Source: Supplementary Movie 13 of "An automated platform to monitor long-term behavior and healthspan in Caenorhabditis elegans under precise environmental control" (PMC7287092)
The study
The authors built HeALTH, an automated microfluidic system that houses single C. elegans worms, controls their temperature and food, and films them repeatedly to follow behaviour and lifespan across genotypes, food levels and temperatures.

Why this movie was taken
It is one of three example time-lapses (Movies 13-15) of single daf-2(e1368) insulin/IGF-1 pathway mutants; each shows a different worm. One worm is in a circular chamber 1.5 mm in diameter, perfused with E. coli HB101 and C22, a compound that makes progeny inviable. It was kept at 20°C and OD600 10 from L4 to Day 1 adult, then at 25°C and OD600 5 from Day 2. Monochrome camera, red LED ring illumination, no fluorescent marker. The platform records 10 s clips at 14 fps; the movie compiles clips from different ages, so there are jumps, and is shown at twice the speed. Age is printed in the frames, from L4 to Day 35 adult; exact clip times are not given. No scale bar is stated.

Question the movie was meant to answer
How do the appearance and movement of one daf-2 worm compare across ages on the device?

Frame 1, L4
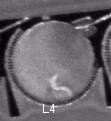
This is a single C. elegans that lacks full function of DAF-2, its insulin/IGF-1 receptor, and it is living in liquid with bacteria flowing past as food. A worm moves when excitatory and inhibitory motor neurons contract the dorsal body-wall muscles while relaxing the ventral ones, then the reverse, so that bends travel along a body held stiff by its pressurised cuticle. In other work, weak DAF-2 signalling lets the transcription factor DAF-16/FOXO enter nuclei and switch on stress-resistance and maintenance genes, which extends life. The e1368 allele is temperature-sensitive, so the later move to 25°C should reduce signalling further, after development is past the dauer decision. C22 keeps offspring from adding to the chamber. The experiment asks how long this animal's body and neuromuscular output hold up.

Here the worm is in its last larval stage, when the gonad and vulva are normally maturing. Its slender body, roughly 0.6–0.7 mm judged against the chamber, fits an L4 that has yet to reach adult size. Opposite bends along its length form an S, showing that muscles on the two sides are shortened in different regions, as in an undulating animal. One frame cannot give its speed or direction, and head and tail are not distinguishable.

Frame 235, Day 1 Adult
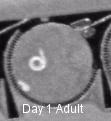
The worm has completed the L4-to-adult transition and grown, with vigorous, flexible movement. Its body is now about 0.9 mm long and thicker, against roughly 0.6 mm before. Known contributors to such growth are gonad and germline expansion and enlarging hypodermis and intestine, though none is resolved here. At 20°C, DAF-2 in this e1368 mutant probably retains enough signalling for reproductive development; dauer arrest is mainly a higher-temperature effect.

As an L4 it re-bent repeatedly while staying in one part of the chamber. As an adult it travels across it, passing from a shallow S through a J, then tightening from an open posture into a nearly closed ring with one end protruding. Body-wall muscle must be strongly shortened along one side, with the opposite side relaxed. This resembles an omega turn, a reorientation in which the head normally curls ventrally, but head and ventral side cannot be identified. The stationary mass by the wall could be clumped bacteria or inviable eggs.

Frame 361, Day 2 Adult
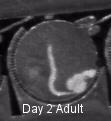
On Day 2 the worm is still growing but has become much less active in this clip. Its visible body traces about 1.2 mm up to the clump, against roughly 0.9 mm on Day 1, as expected for a young adult whose intestine, hypodermis and germline can keep enlarging. Over several seconds it does not swim or coil. It slowly relaxes a hook near one end into an L while the rest shifts only slightly, so its muscles hold a posture and change it gradually.

Decline from ageing is unlikely this early. Well-fed worms alternate between roaming and dwelling, controlled partly by serotonin and PDF neuropeptide signalling, so this may be an ordinary dwelling bout. The mutation is a weaker explanation: class 2 daf-2(e1370) adults become paralysed at 25°C, but class 1 e1368 adults are described as behaving normally at 20°C and 25°C (PMC12324348). One clip cannot separate a passing bout from the temperature shift. The thinner, probably tail end touches a clump far larger than Day 1's mass. This could be accumulated bacteria or inviable eggs, and feeding on it is not shown.

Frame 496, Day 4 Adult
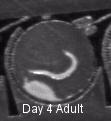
The worm keeps its capacity for large bends after the move to 25°C, so the stillness on Day 2 was probably a passing low-activity bout rather than lasting weakness. On Day 3 it re-bends its whole body again and again for about 4–5 s, switching between opposite C, S and nearly straight shapes from one half-second to the next. It then settles into a broad arch for the rest of the clip, while its thinner, probably tail end flexes back and forth. Motor circuits therefore shift contraction rapidly between the two sides and then quieten within a single clip, without carrying the worm far. This late part resembles dwelling, though neither feeding nor the neuromodulators behind it can be seen.

By Day 4 the worm holds a deep hook with an opposite bend beside it, so muscles on both sides can still shorten in separate regions. Its body measures about 1.2–1.3 mm, little more than on Day 2, so growth has probably slowed. No larvae are evident, consistent with C22. The clump has been reshaped and shifted along the wall between clips, presumably by flow or the worm, and its composition remains unresolved.

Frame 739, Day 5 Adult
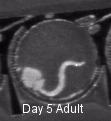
The worm switches from vigorous whole-body movement on Day 4 to staying in place on Day 5, while keeping its ability to bend. On Day 4 it straightens its hook into an S, bends the same region the opposite way, and curls into a nearly closed ring for a second or two. It then opens through a C into a long, shallow S within seconds. Body-wall muscle along almost its whole length can therefore shorten on one side and then relax. In other work e1368 is a class 1 allele whose adults behave normally at 20°C and 25°C, whereas class 2 e1370 adults become paralysed at 25°C (PMC12324348), which fits.

On Day 5 it holds an S for most of the clip, then bends its free end sharply in the last few seconds. That end tapers like a tail, so the head is probably in the clump, and the worm may be dwelling on bacteria, though pharyngeal pumping is not resolved. As it re-bends, the notch in the clump narrows, suggesting the worm is pushing soft material. Such quick alternation argues against steady neuromuscular decline.

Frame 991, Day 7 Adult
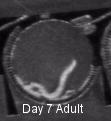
The worm keeps alternating between mobile and resting states, which still looks more like behavioural switching than ageing. On Day 6 it lies extended across open liquid and beats continuously, its bends reversing from one half-second to the next through S and C shapes, before its body swings to a new angle late in the clip. Motor circuits therefore still drive rapid alternation between the two sides along the whole body. Its length is about 1.2–1.3 mm, so growth has largely levelled off, and the body now nearly spans the chamber. The authors report that such confinement turns swimming into more crawling-like movement as worms grow, so smaller excursions need not mean weakness.

The liquid scatters less light relative to the surrounding chip than on Day 5, probably because fewer bacteria are suspended. Low food favours roaming in wild type (PMC2762077), but Day 4 was also vigorous in cloudier liquid. The old clump is gone or broken up, leaving pieces and particles.

On Day 7 the liquid is cloudier again and the worm holds one bent posture almost unchanged for the whole clip, with one end curled into deposits along the wall. This could be dwelling or quiescence, but it is not an expected defect of the e1368 allele. Feeding and which end is the head cannot be resolved.

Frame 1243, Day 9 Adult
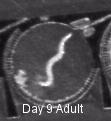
The worm is now still or nearly still in three successive daily clips, so it may be spending more of its time at rest, although brief clips can miss active bouts between them. On Day 8 it holds one shallow S almost unchanged, its hooked end near the wall. On Day 9 it keeps several alternating bends fixed along most of its body while one end slowly unfolds from a sharp hook into line with the rest. Local muscle relaxation or a weak opposite contraction could produce this, without a wave travelling down the body.

The maintained bends suggest that muscle tone remains patterned, and favour dwelling or quiescence over paralysis. Because e1368 adults are described as behaving normally at 25°C, the mutation alone does not predict this inactivity, and early age-related slowing cannot now be excluded. Length stays near 1.2 mm, with no obvious shrinkage. Faint haze beside the worm on both days may be loose bacteria, but feeding is unresolved. The brighter Day 9 body is not clear evidence of tissue change, because deposits brighten too.

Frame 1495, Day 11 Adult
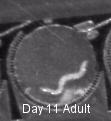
The worm can still re-bend much of its body at Day 10, which weakens the suggestion that rest was taking over, but the movement does not carry it across the chamber. One half tightens from a shallow arch into a sharp bend over about 5 s, then an opposite bend follows and reaches about mid-body by the end of the clip. The other half keeps its hook but is shifted bodily as the rest re-bends. Contraction therefore still switches sides within seconds, at least over half the body.

On Day 11 the worm keeps its alternating bends, but its blunter half tilts and straightens gradually from the start of the clip and reaches most of its new angle within about 4 s. The tapered half shifts slightly and then settles back. The blunter end is probably the head, because the other tapers like a tail. Head and neck muscles are controlled largely by nerve-ring motor neurons, so the front can search while the rear stays put. This fits dwelling, perhaps near bacteria in the new deposit beside it, but feeding is not resolved. In other work, ageing worms also lose travel before head movement, so mild decline remains possible. Length stays near 1.2 mm.

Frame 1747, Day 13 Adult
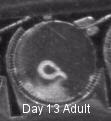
The worm still adjusts its posture on Day 12, then rests in a tight coil on Day 13, without travelling in either clip. On Day 12 one end opens from a hook into a wider V while the tapered, probably tail end curls the other way. The middle keeps its bends, so muscle contraction is being changed slowly and locally, mainly early in the clip.

On Day 13 the body forms a closed loop with its ends lying together, unchanged for the whole clip of about 9 s. An omega turn normally opens within a second or two, so this is probably a resting posture, with muscle along one side kept shortened. Quiescence fits, but muscle stiffness or the ends sticking together cannot be excluded. Haze, perhaps settled bacteria, collects beside the worm, so food is probably within reach. The open liquid is darker, but so is the chip above it, so dimmer lighting may explain this rather than fewer suspended bacteria. Length remains about 1.1 mm where it can be traced.

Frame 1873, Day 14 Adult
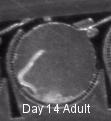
The worm has come out of its Day 13 coil but is at rest again, holding a new posture with almost no change for the whole Day 14 clip. The loop has opened into a long, nearly straight half and a sharp bend against the wall, which argues against permanently stuck ends or a body locked in a coil. Muscle relaxation, or contraction on the opposite side, probably opened it between clips, although flow could have helped move the body.

The thinner end, probably the tail, keeps a slight opposite curve near the shrunken haze, while the other end makes no clear searching movement, unlike on Day 11. This fits quiescence, but age-related loss of motor drive would look similar without a stimulus. The settled haze has shrunk while the worm's state has not changed, so its stillness does not track the nearby deposit. The visible length, about 1.1–1.2 mm, does not establish shrinkage.

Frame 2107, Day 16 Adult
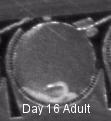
The worm remains at rest within each clip but takes up a new posture each day, so its muscles are probably still being driven between recordings, although flow may also shift it. On Day 15 it holds a spiral of more than a full turn, with its outer end lying free. Muscle along one side must stay shortened over much of the body, and adhesion of the ends cannot explain this coil as it might have on Day 13. By Day 16 the spiral has opened into a hook, arguing against permanent contracture. Repeated coiling could mean that one side's muscles dominate at rest, but this is a guess.

The deposit, probably settled bacteria, swells around the worm on Day 15 and thins by Day 16, so lack of food is an unlikely cause of the stillness. One end scatters light strongly on both days. Bacteria packed in the pharynx or hindgut could do this, as in other ageing worms, but neither organ is resolved. The buried body prevents a Day 16 length estimate.

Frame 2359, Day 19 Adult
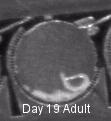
The worm still changes posture between days, and it now moves slowly within clips again after four still ones. On Day 17 it holds a J, but its free limb leans over and the curve at its base shifts steadily through the clip. On Day 18 the hooked end curls further inward while the arch beside it sinks by about 0.05 mm and flattens slightly. This creeping change runs through the whole clip, so some muscle drive persists, but no wave travels along the trunk. That hooked end may be the head, since the other tapers into the deposit. By Day 19 the worm has formed a loop with its ends crossed.

Most curvature on these days falls on one side, unlike the alternating bends of Days 9–11, modestly supporting the guess of one-sided dominance at rest, although dorsal and ventral remain unidentified. Weakening motor drive now seems more plausible, but quiescence cannot be excluded without a stimulus. The deposit largely clears on Day 18 and returns on Day 19 without restoring travel. Day 18 length, about 1.1 mm, is similar to the previous week's.

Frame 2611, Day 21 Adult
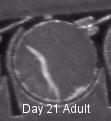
The worm rests within the Day 19 and Day 20 clips, but between days it uncoils fully, so its body is not locked by contracture. On Day 19 it holds the crossed loop unchanged for the whole clip. By Day 20 it has opened into alternating bends, which it also holds nearly still, and by Day 21 it lies in a shallow S across open liquid with one end at the wall. Muscles were probably driven between recordings, though relaxation and flow could also have straightened and moved the body. Opposite bends on both days weaken the guess that one side's muscles dominate at rest.

On Day 20 strong scatter just inside one tip fades steadily during the clip, by roughly a fifth, as that end shifts by only about 0.01 mm. By Day 21 it is absent. Packed gut contents should not fade in seconds, so slight rolling of that end under the ring light is more likely, and could be the one trace of movement in this clip. Visible length is about 1.1–1.2 mm, so shrinkage is not supported. Much of the deposit has cleared by Day 21. This single frame cannot show whether the worm has resumed travelling.

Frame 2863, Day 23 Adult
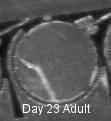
The worm stays at rest within the Day 21 and Day 22 clips but still changes shape between days. It keeps the Day 21 S almost unchanged, so stretching into open liquid was not a return to travelling. By Day 22 it lies in a wide C against the wall and holds that just as steadily, without clear head searching. By Day 23 it has straightened, apart from a bend near one end. Muscle drive between recordings probably continues, though passive relaxation and flow could contribute. Lasting quiescence and age-related loss of motor drive remain inseparable without a stimulus.

Strong scatter returns about 0.2 mm from one tip on both Day 22, with a second spot nearer the tip, and Day 23. Its recurrence favours an internal source, perhaps bacteria packed near the pharynx–intestine junction, but the hindgut or lighting could also explain it. Visible length is about 1.1 mm on Day 22, compatible with at most slight shrinkage.

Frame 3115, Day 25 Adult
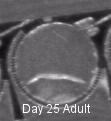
The worm stays at rest through the Day 23 and Day 24 clips, but still reaches a new posture each day. The bend near one end on Day 23 has opened into a smooth, shallow arch on Day 24, and by Day 25 a bend is again present near one end. Such local bending suggests that some muscle drive persists between recordings, although flow could shift or flex a limp body. Since Day 20 the worm has mostly held shallow curves rather than the coils of Days 13–19, so muscles may now be sustaining weaker contraction. That would fit late decline, but quiescence remains possible.

Strong scatter appears near both ends on Day 24, then farther along the trunk and beside a bend on Day 25. This weakens the earlier idea of a single packed site near the pharynx–intestine junction; several gut sites or body angle under the ring light could contribute. Haze, probably settled bacteria, lies between worm and wall. Length remains about 1.1–1.2 mm, without clear shrinkage.

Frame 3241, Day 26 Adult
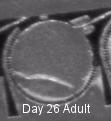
The worm stays at rest through the Day 25 clip, then takes up another posture by Day 26. On Day 25 it holds the bend near one end and the gentle arch of its trunk without searching or propagating a wave. By Day 26 that end, if it is the same one, curves the opposite way and reaches the wall, while the trunk keeps a shallow arch. Muscle on the opposite side may have shortened there between recordings, which would mean local motor drive persists. Contact with the wall, flow or body roll could also reverse the bend, so this is weaker evidence than movement within a clip, last clear on Day 18.

The strong scatter near that end on Day 25 has gone, while a milder patch remains near mid-trunk, so a fixed, packed gut site still looks unlikely. The haze, probably settled bacteria, has thinned to a band along the wall. Length remains about 1.1–1.2 mm, without clear shrinkage.

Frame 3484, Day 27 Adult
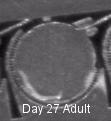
The worm rests through the Day 26 clip, but on Day 27 one end gives a brief, small flick. On Day 26 it holds its shallow arch across the liquid without head searching or a travelling wave. By Day 27 its trunk lies in a C that follows the chamber wall, so flow could have pressed a relaxed body there without active bending.

A sharp bend about 0.1 mm from one fine, probably tail tip turns the tip away from the wall. Over the first few seconds this kinked end lifts slightly, then it drops toward the wall by about 0.05 mm within half a second, and mostly recovers over the next second. The rest of the trunk and the deposits barely move. So local and fast a movement is what a muscle twitch would do, and it is the best sign of live motor drive since Day 18. A local pulse of flow on a loosely held tip is not excluded.

Scatter is strong at this bend, as on Day 25, which may reflect angle under the ring light more than gut contents. Haze, probably settled bacteria, has built up at another part of the wall. It also blurs the trunk, so the visible length of about 1.0–1.1 mm does not establish shrinkage.

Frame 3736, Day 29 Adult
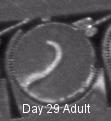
The worm can still take up a deep bend at Day 29, which weakens the Day 25 idea that its muscles now sustain only shallow curves. On Day 28 it rests almost straight in a shallow S, so the sharp kink of Day 27 was reversible rather than a permanent loss of stiffness. Its body pivots by a degree or two in the first seconds and then stays put. This hardly changes its shape, so flow could have turned it. By Day 29 half its body curves into a broad hook in open liquid, where the wall cannot mould it. Muscle shortened along one side is therefore probable, although stiffness or flow could help hold the shape.

The hook is broadly held, but its free tip curls further inward by about 0.02–0.03 mm early in the clip and then wavers slightly, while the trunk between it and the wall moves much less. This is a small change of shape rather than a drift, so it leans toward surviving local motor drive, as the Day 27 flick did. There is no travelling wave or wide head searching.

Visible length is about 1.1 mm on Day 28 and 1.3 mm on Day 29, possibly including deposit, which argues against lasting shrinkage. Haze, probably settled bacteria, has spread in patches along the wall.

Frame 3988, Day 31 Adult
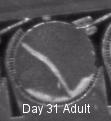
The worm now mostly lies extended, but on Day 30 it again changes a bend within a clip. Nearly straight across the chamber, with one end at the wall, it sharpens the kink about 0.2 mm from that end as the kinked part moves by about 0.03 mm over the clip. The trunk shifts much less. Weak muscle shortening on one side would do this. The change is small, so flow or contact with the wall could also cause it. Coming after the small tip movements of Days 27 and 29, it adds to the case for some surviving local motor drive.

By Day 31 the worm has swung to another orientation and holds a shallow arch unchanged throughout the clip, its finer, probably tail end in the deposit. Losing the Day 29 hook shows that it was not a fixed contracture. Muscle relaxation and flow could explain the new position, so stillness proves neither quiescence nor death. Scatter near the kink brightens and fades during the Day 30 clip, supporting a body-angle effect.

Length is about 1.2–1.3 mm, so shrinkage remains unsupported. The deposit, probably bacteria, has thickened without prompting travel.

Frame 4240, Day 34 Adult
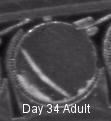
The worm makes no clear movement within the Day 32 or Day 33 clips, and the case for surviving motor drive is weakening. Since Day 31 it has lain extended across the same part of the chamber, its finer, probably tail end staying near the deposit. Only the shallow arch changes: nearly straight on Day 32, bowed away from the nearby wall on Day 33, then bowed toward it on Day 34.

Muscle shortening on the opposite side could reverse the bend, but so could flow rolling or flexing a passive body held near both ends. Day-to-day posture change is therefore weaker evidence of muscle activity here than in earlier weeks. The continuous outline and length of about 1.1–1.3 mm suggest no gross collapse, but cuticle can outlast death, so life is not established.

The deposit, probably bacteria, swells beside the worm on Day 33 and thins by Day 34, more likely cleared by flow than grazed by a still animal.

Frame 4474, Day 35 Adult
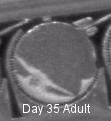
The worm now looks like a passive obstacle on which material collects, with no sign of motor drive. On Day 34 it keeps its shallow arch, and in the last few seconds the trunk slides sideways by only about 0.01 mm without changing shape, as flow would move a passive body. On Day 35 it lies completely still, turned only slightly toward the nearby wall since Day 34, which flow or the deposit could do. The deposit, probably bacteria, has grown out from the wall and joined the trunk near mid-body. An animal bending often would probably break such a soft bridge, so long stillness between recordings is likely too.

The trunk looks swollen and ragged at that point. Adhering deposit explains this best, but material leaking from the vulva, as in some old worms, cannot be excluded. Length is about 1.2 mm on Day 34, so shrinkage remains unsupported.

Overall, this daf-2 mutant travelled freely early and was mostly resting by the second week. It moved slowly on Days 17 and 18, and made only small local movements on Days 27, 29 and 30. Late quiescence, motor failure and death cannot be separated without a stimulus.

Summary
This worm moves when motor neurons contract body-wall muscle on one side and relax it on the other, bending a pressurised body. In other work, reduced DAF-2 insulin/IGF-1 signalling frees DAF-16/FOXO to raise tissue maintenance and extend life. The worm grew from about 0.6–0.7 mm at L4 to 1.2–1.3 mm by Day 4, then measured roughly 1.1–1.3 mm, without proven shrinkage. It swam and coiled on Day 1, was quiet on Day 2, and bent vigorously again on Days 3, 4 and 6, so early stillness was reversible. From Day 7 it mostly rested, although it re-bent much of its body on Day 10 and changed posture on Days 11 and 12. It held coils or loops on Days 13, 15 and 19, with slow bending on Days 17 and 18. Later movement within clips was tiny and local: a brief flick of one end on Day 27, curling of a hook tip on Day 29 and a sharpening kink on Day 30. From Day 31 it lay extended without changing shape within a clip, and by Day 35 a deposit, probably bacteria, bridged to its trunk.

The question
The movie answers this partly. Appearance changes from a slender, S-shaped L4 to a longer, thicker adult (Day 7), then, after many hooked or coiled postures (Day 16), to a mostly extended body (Day 26) joined to deposit by Day 35. Movement falls from whole-body swimming and coiling (Days 1, 3, 4 and 6), through slower or local bending (Days 9–12 and 17–18), to shifts of about 0.05 mm or less (Days 27–30), then none that needs muscle. The decline is uneven, with still clips on Days 7, 8 and 13–16 before renewed movement. Growth in a confined chamber also turns swimming into more crawling-like movement, as the authors report. Short clips, changing deposits and the lack of a stimulus prevent measuring total activity or separating quiescence, motor failure and death. A companion daf-2 worm still bent its whole body on Day 47 between still clips, and a wild-type worm last did so clearly on Day 18, so this worm's early quiet is not typical of every daf-2 animal. Single worms cannot show what daf-2 causes. Class 1 e1368 adults are otherwise described as behaving normally at 25°C (PMC12324348).

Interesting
First, the worm took up new postures between still clips, especially on Days 13–23. It may rest for long periods but move in rare bouts. The small late movements on Days 27–30 fit this. I am moderately confident for the coiling period and less so later, when flow could move it. Continuous filming, flow-off periods and vibration or blue-light stimulation would test this, with muscle calcium imaging.

Second, tight coils and loops clustered on Days 13–19, then mostly gave way to shallow curves, although a hook returned on Day 29. This could mark a passing dorsal–ventral imbalance in muscle drive before tone weakens. Confidence is low. Tracking curvature in many worms with dorsal and ventral muscle calcium reporters would test it.

Third, deposit built up and cleared repeatedly, then joined the trunk by Day 35. Lost movement may let bacteria settle, or deposit may restrain a weak worm; vulval leakage is also possible. Confidence in the association is moderate, but in its cause low. Fluorescent bacteria, worm-free chambers and flushing the deposit could separate these.

